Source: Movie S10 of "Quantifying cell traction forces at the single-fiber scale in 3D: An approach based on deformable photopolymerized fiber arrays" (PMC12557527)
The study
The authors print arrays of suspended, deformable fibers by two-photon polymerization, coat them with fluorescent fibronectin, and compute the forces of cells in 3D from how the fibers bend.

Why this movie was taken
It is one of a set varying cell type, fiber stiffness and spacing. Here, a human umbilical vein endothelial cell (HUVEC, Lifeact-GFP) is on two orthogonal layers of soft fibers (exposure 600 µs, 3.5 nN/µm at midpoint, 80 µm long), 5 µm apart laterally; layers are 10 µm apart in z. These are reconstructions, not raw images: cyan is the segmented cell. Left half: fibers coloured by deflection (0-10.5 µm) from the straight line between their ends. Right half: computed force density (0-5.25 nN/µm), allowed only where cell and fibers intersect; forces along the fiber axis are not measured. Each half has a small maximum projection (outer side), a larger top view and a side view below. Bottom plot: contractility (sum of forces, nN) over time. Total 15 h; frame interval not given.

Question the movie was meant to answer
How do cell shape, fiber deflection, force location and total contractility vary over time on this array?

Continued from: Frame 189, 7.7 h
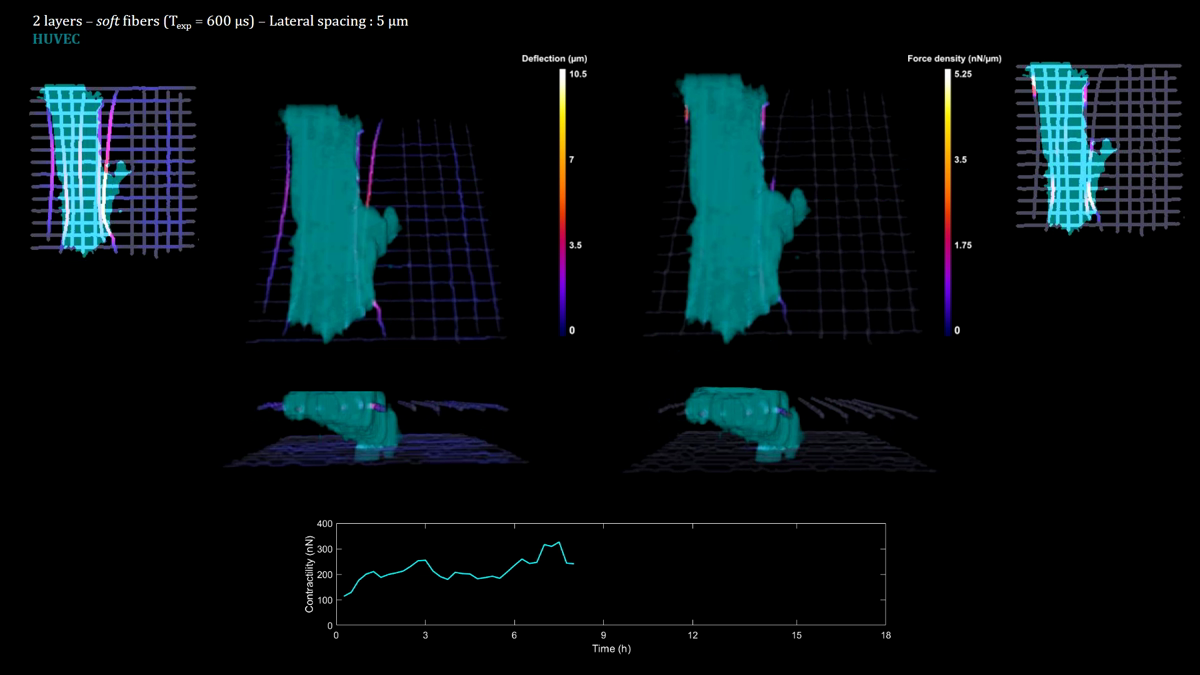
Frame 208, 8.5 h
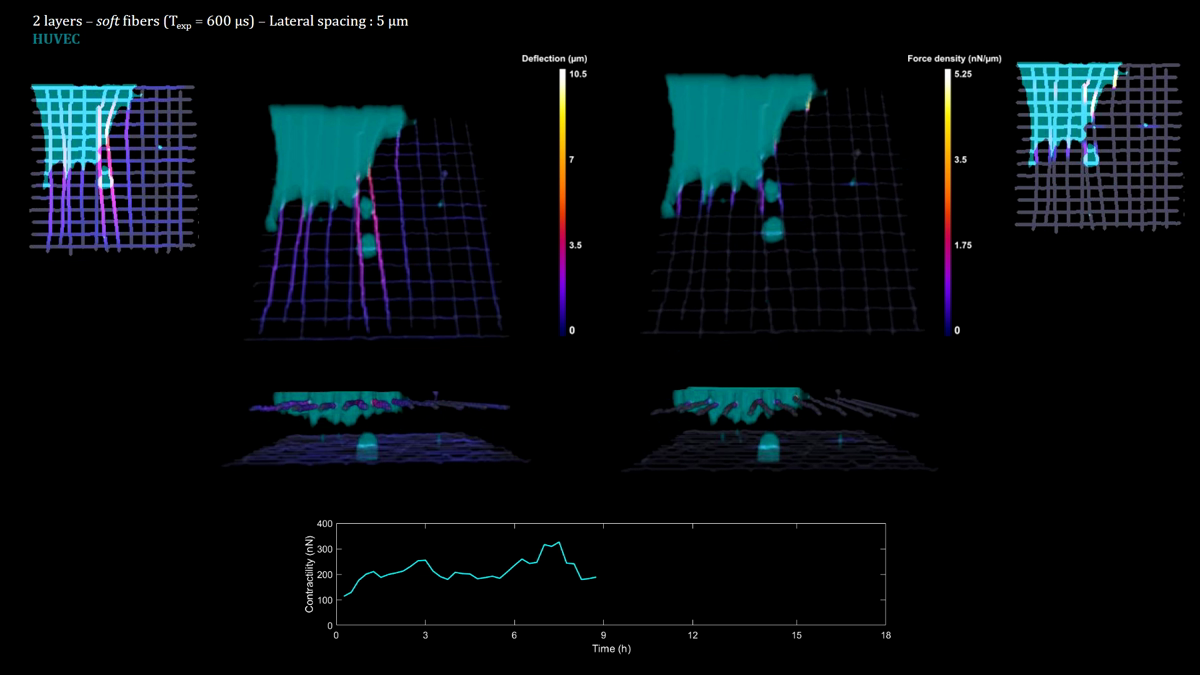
The cell completes its move to the original end: it lets go of the newer end, shortens and shifts almost entirely onto the upper layer. By 8.0 h its trailing edge has retracted to a row of points on individual upper fibers. By 8.5 h it has shortened to roughly half the array, consistent with adhesions between fibers letting go first and fiber-bound ones lasting longest. The arm stub also goes, leaving a small piece near the upper fibers that may be a torn-off fragment or a lobe on an unresolved tether. The rounded piece left behind at 5.0 h is exposed again on the lower layer, in the same place, so it did not come from the arm.

As it shortens, the cell widens, and by 8.5 h a new lobe follows the array edge at the original end toward the former arm side, with about 4 nN/µm at its edge. The trailing points pull only about 1 nN/µm.

Contractility falls from about 245 to 180 nN by 8.0 h, then recovers slightly to 190. Lost newer-end grips and lost lower-layer contact probably both contribute. The plateau during later shortening suggests the trailing grips had little sideways load left.

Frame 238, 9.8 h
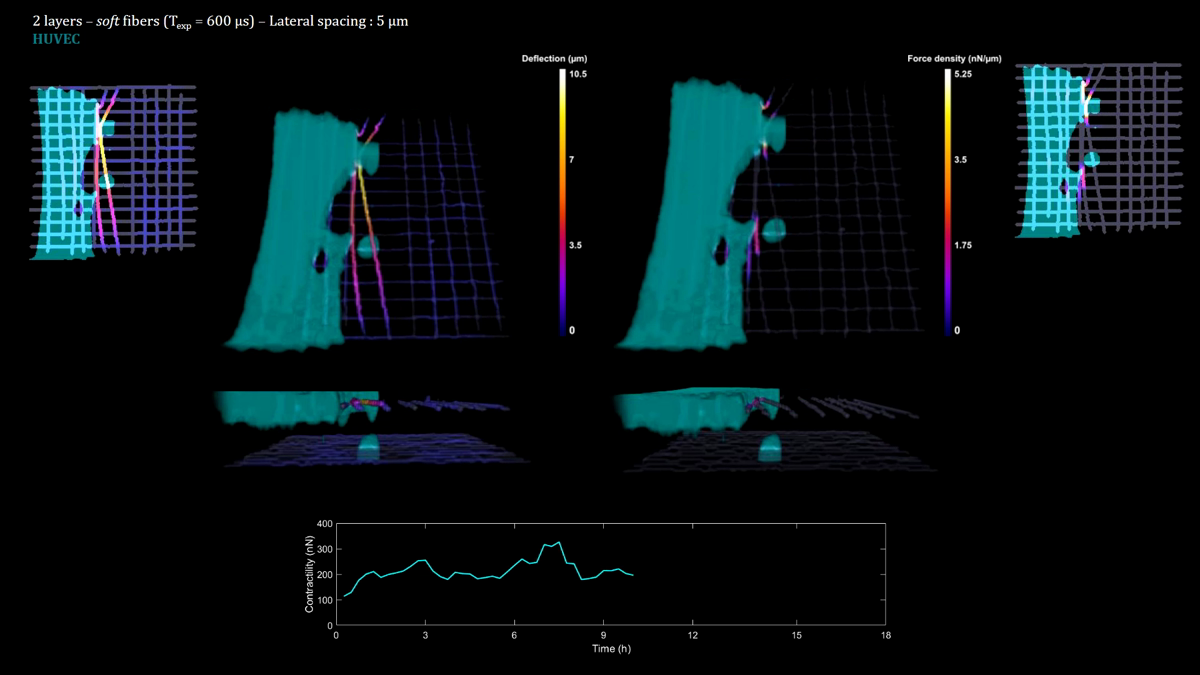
The cell reverses toward the newer end and becomes a column spanning the upper fibers, this time along the flank opposite its former arm. It advances as a pointed tip on the outermost fibers by 8.8 h and reaches the newer end by about 9.0 h, while the original end still holds. It then widens fiber by fiber into a foot, fitting guided tips followed by lamella. By 9.8 h a side lobe rejoins the column around a small gap, probably lamella still closing between fibers.

The lobe at the original end shrinks abruptly between 9.6 and 9.8 h. Its outer fibers, now exposed, angle sharply from their fixed ends toward the cell, with deflection reaching about 8-10 µm, so the remaining grips still pull hard.

Contractility rises from about 190 to 220 nN, then slips to about 195 as that lobe withdraws. An isolated force patch away from the cell at 8.8 h is probably a reconstruction error. Visible lower fibers stay nearly straight, so the pull is mostly on one layer. The rounded piece there neither moves nor bends fibers, as expected of a separate body the cell no longer holds; the smaller piece disappears.

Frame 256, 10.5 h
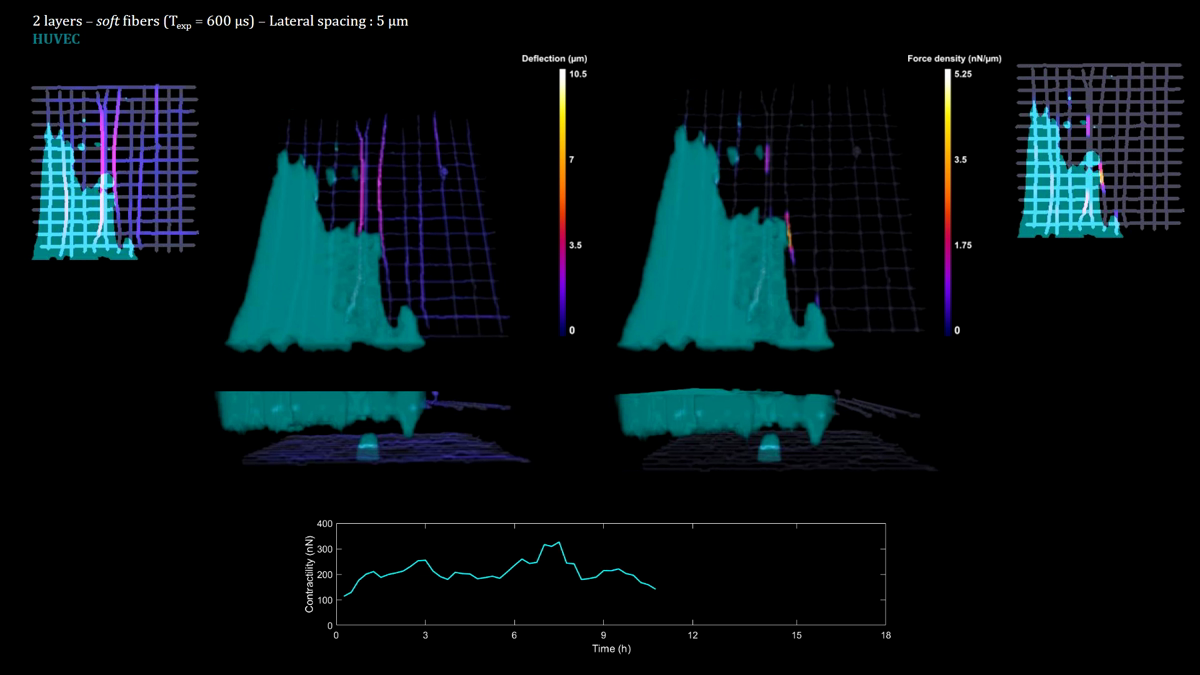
The cell lets go of its original end and gathers at the newer end, spreading sideways there while its total pull fades. By 10.0 h the shrunken lobe has released its outer fibers, which spring back from about 8-10 µm of deflection to roughly 2 µm. The original end then tapers and by 10.5 h has withdrawn to points on individual upper fibers. Small pieces remain nearby, one beside a weakly loaded stretch of fiber, so some are probably lobes on unresolved tethers.

At the newer end, the foot creeps across the upper fibers toward the former arm side. A broad sheet grows back along them to about mid-array, with a new small prong beside it. Its outer edge pulls hard at 10.0 h (nearly 5 nN/µm), less at 10.3 h, then about 3.5 again, consistent with young grips turning over.

Contractility slides from about 195 to 140 nN, its lowest since the first hour, so the new front does not cushion this release. Visible lower fibers stay nearly straight; the rounded piece still sits there, apart from the body now spreading above it.

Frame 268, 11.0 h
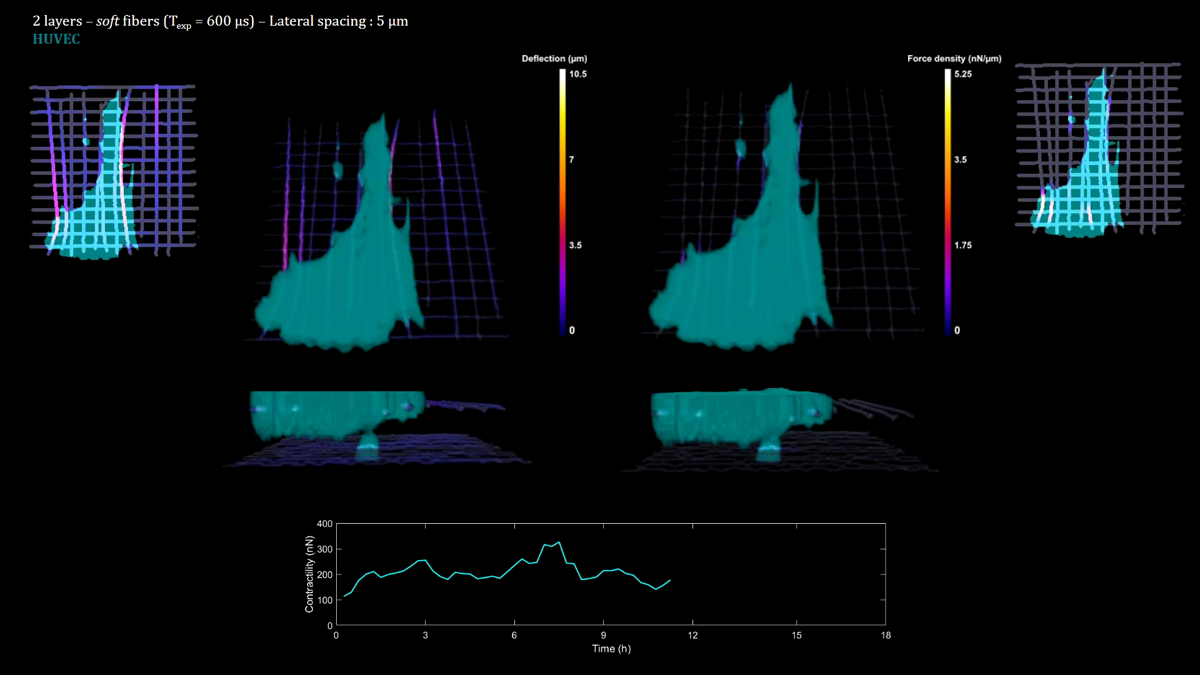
The cell swaps long fronts without leaving its newer end. The column that pointed toward the original end on the flank opposite the former arm shrinks back, while the neighbouring sheet sends a narrow protrusion along upper fibers it had already been bending. By 10.8 h this crosses most of the array, and by 11.0 h it all but reaches the original end. Growth and withdrawal overlap in time, so membrane and actin from the old column probably feed the new one.

A side branch at 10.8 h pulls on outer upper fibers at about 2 nN/µm. By 11.0 h it is only a thin spike and those fibers have largely straightened, another front tested and dropped. On the retreating flank, exposed fibers slant inward by about 3-4 µm, so its remaining grips still pull.

Contractility recovers from about 140 to 180 nN, probably as new grips load. In the side view, the body now reaches down to the rounded lower-layer piece, though real contact is uncertain; visible lower fibers stay nearly straight.

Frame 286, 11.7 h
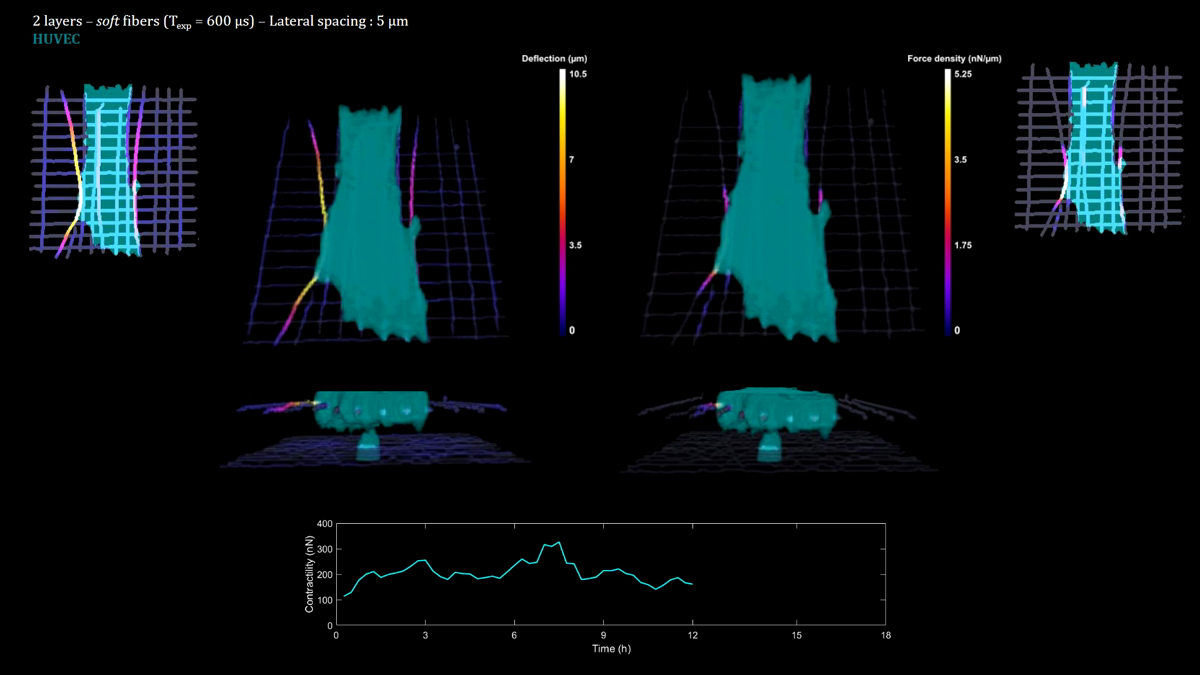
The cell turns its new narrow front into a broad column toward the original end while drawing in its wide foot at the newer end. By 11.2 h the tip has become a blunt end at the original array edge, with about 4 nN/µm on flanking fibers. It then widens across neighbouring upper fibers, and the force there falls to about 1 nN/µm, probably as lamella fills in and load is shared or shifted under the body, where it is hard to see.

The foot's flank opposite the former arm withdraws mostly between 11.2 and 11.5 h. Its grip on one outer fiber persists, so the retracting edge drags that fiber inward: deflection climbs from about 3-4 to 8-9 µm, with roughly 4-5 nN/µm where it enters the cell.

Contractility nevertheless edges up to about 190 nN, then slips to 160, so a few strongly bent fibers do not replace the lost grips. The small piece beside the column merges with it by 11.7 h. Visible lower fibers stay nearly straight.

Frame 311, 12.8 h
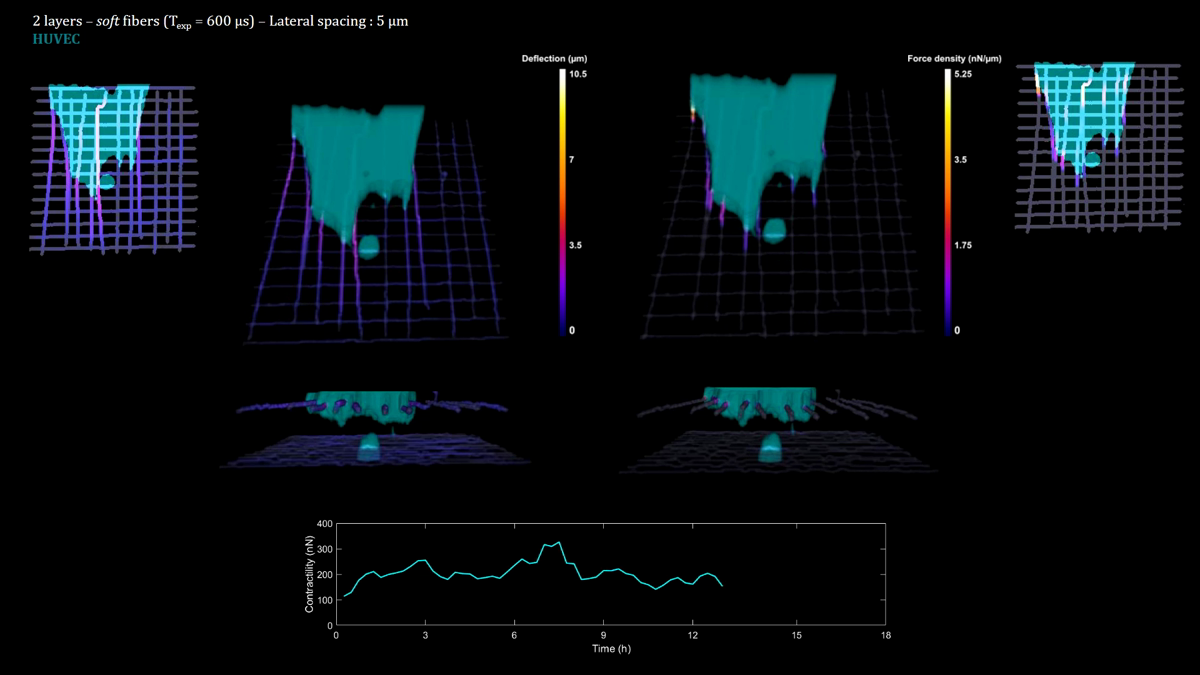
The cell releases its newer end and gathers at the original one, completing another reversal. The foot first tapers, by 12.1 h, to a tail on the former arm side. Between 12.4 and 12.6 h this tail and the last flank grip let go, and the cell shortens abruptly, consistent with adhesions failing together. Force at that grip had already eased from about 4 to 2 nN/µm. The heavily bent outer fiber relaxes from about 8-10 to 5 µm, then to 2-3 µm by 12.8 h, when the trailing edge is a row of weakly pulling points on individual fibers.

Meanwhile a side lobe at the original end becomes part of a fan, pulling outer fibers with nearly 5 nN/µm. Contractility rises from about 160 to 205 nN and barely dips during the sharp retraction, probably because this front was loaded. It then falls to about 155 nN as the trailing edge unloads further.

The rounded lower-layer piece stays put as the body leaves, so the cell is no longer pulling on it.

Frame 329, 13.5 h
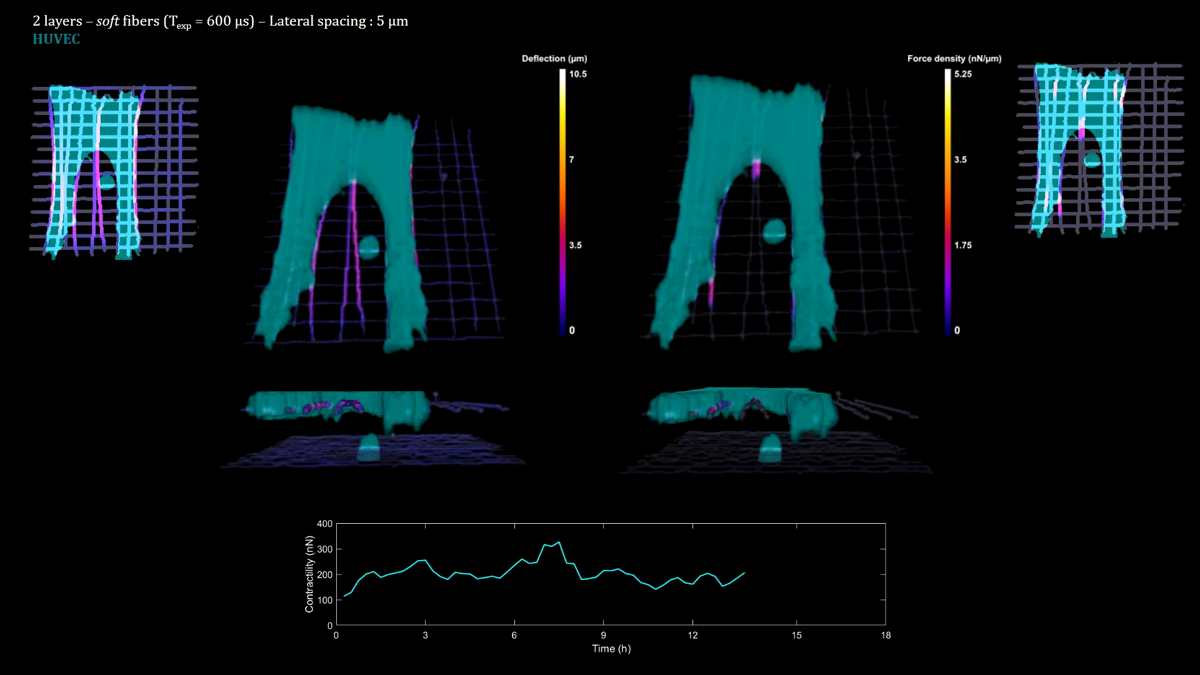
The cell reverses again, this time with two fronts at once, and becomes a U anchored at both ends. The middle of its trailing edge first shortens slightly, while outer fibers on both flanks are pulled at about 4-5 nN/µm by 13.0 h. Prongs then emerge along both flanks and cross more than half the array in about half an hour, reaching the newer end by 13.5 h. Fibers already under load may have favored the new fronts, since adhesions there can guide actin growth.

Between the legs, the edge stays a smooth concave arch, as expected of a contractile edge held between two anchors. Middle fibers converge at its top, bending about 4 µm under at least 2 nN/µm. Lamella has not yet filled this gap.

Contractility climbs from about 155 to 205 nN, probably because both legs gain grips while the original end still holds. Visible lower fibers stay nearly straight, and the rounded piece stays put between the legs.

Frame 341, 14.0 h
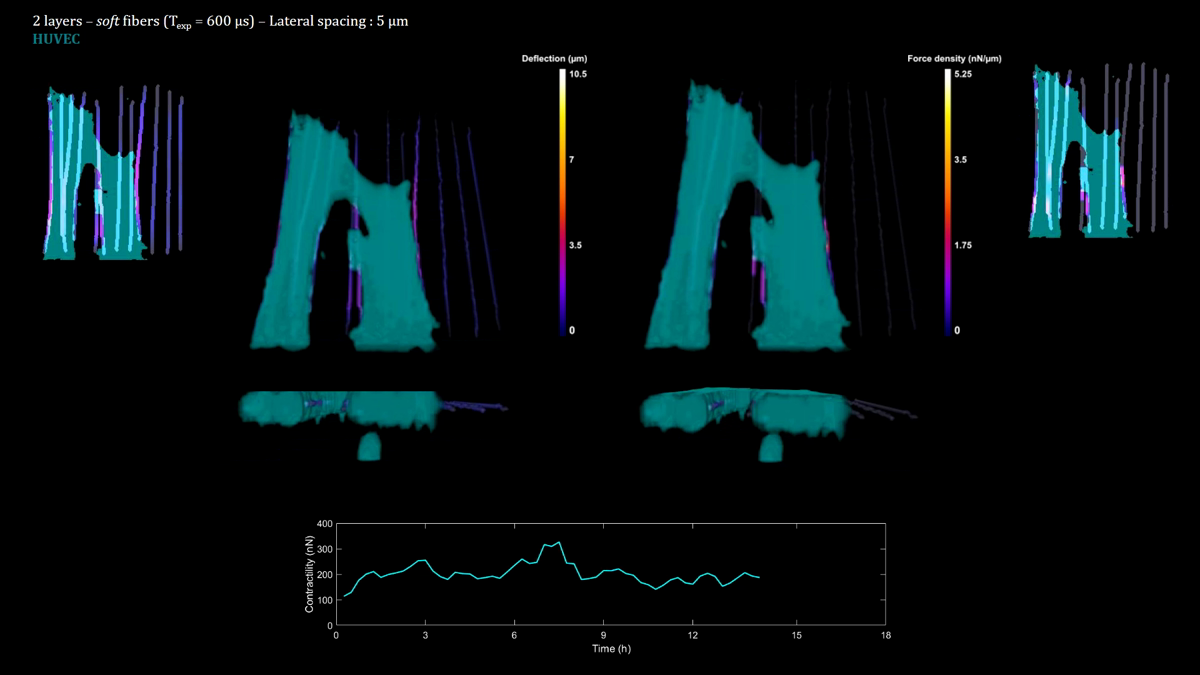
The cell shifts its weight toward the newer end: it releases half of its hold on the original end and widens both legs of the U. By 13.8 h the original-end edge above the leg beside the unoccupied fibers has pulled back, exposing slanted upper fibers, one loaded at about 3 nN/µm. By 14.0 h it has retracted further and most exposed stretches have straightened, so those grips have unloaded. The other leg still spans the array.

The shortening leg spreads first as a foot at the newer end, then thickens toward the arch. Small extensions on a middle fiber partly bridge the gap, probably lamella filling in. That fiber and one on the outer flank carry about 2 nN/µm, while the earlier force focus at the arch's top disappears.

Contractility slips from about 205 to 190 nN, so the new grips probably offset much of the release. The lower fibers are missing from the 14.0 h reconstruction, so this value may omit their load, though they had been nearly straight. The rounded piece stays put beneath the widened leg.

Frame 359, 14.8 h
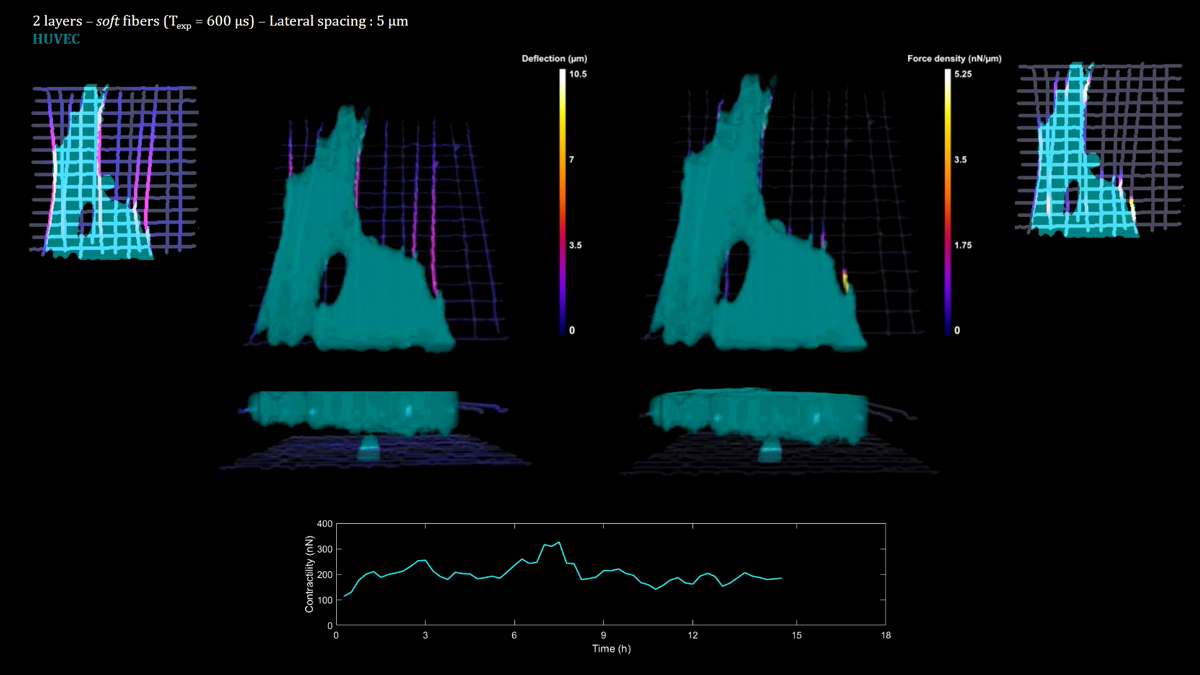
The cell closes its U into a ring at the newer end while keeping a narrow front toward the original end. At 14.3 h the long leg's original-end edge has drawn back to points on individual fibers, the other leg has shortened, and only a slim bridge joins them. By 14.5 h a band connects their feet and a blunt prong reaches the original end again. The hole between the legs then shrinks by 14.8 h, probably as lamella advances around it. The extensions along the middle fiber become the inner edge of the widening leg rather than a bridge, so closure comes mainly from the feet.

Force on fibers lining the hole falls from about 1.5 to below 1 nN/µm. The widening foot instead pulls an outer fiber at over 4 nN/µm, with deflection of roughly 3-4 µm.

Contractility stays near 180-190 nN, so pull is mostly redistributed. Lower fibers are reconstructed again and nearly straight, so their absence at 14.0 h probably cost little force.

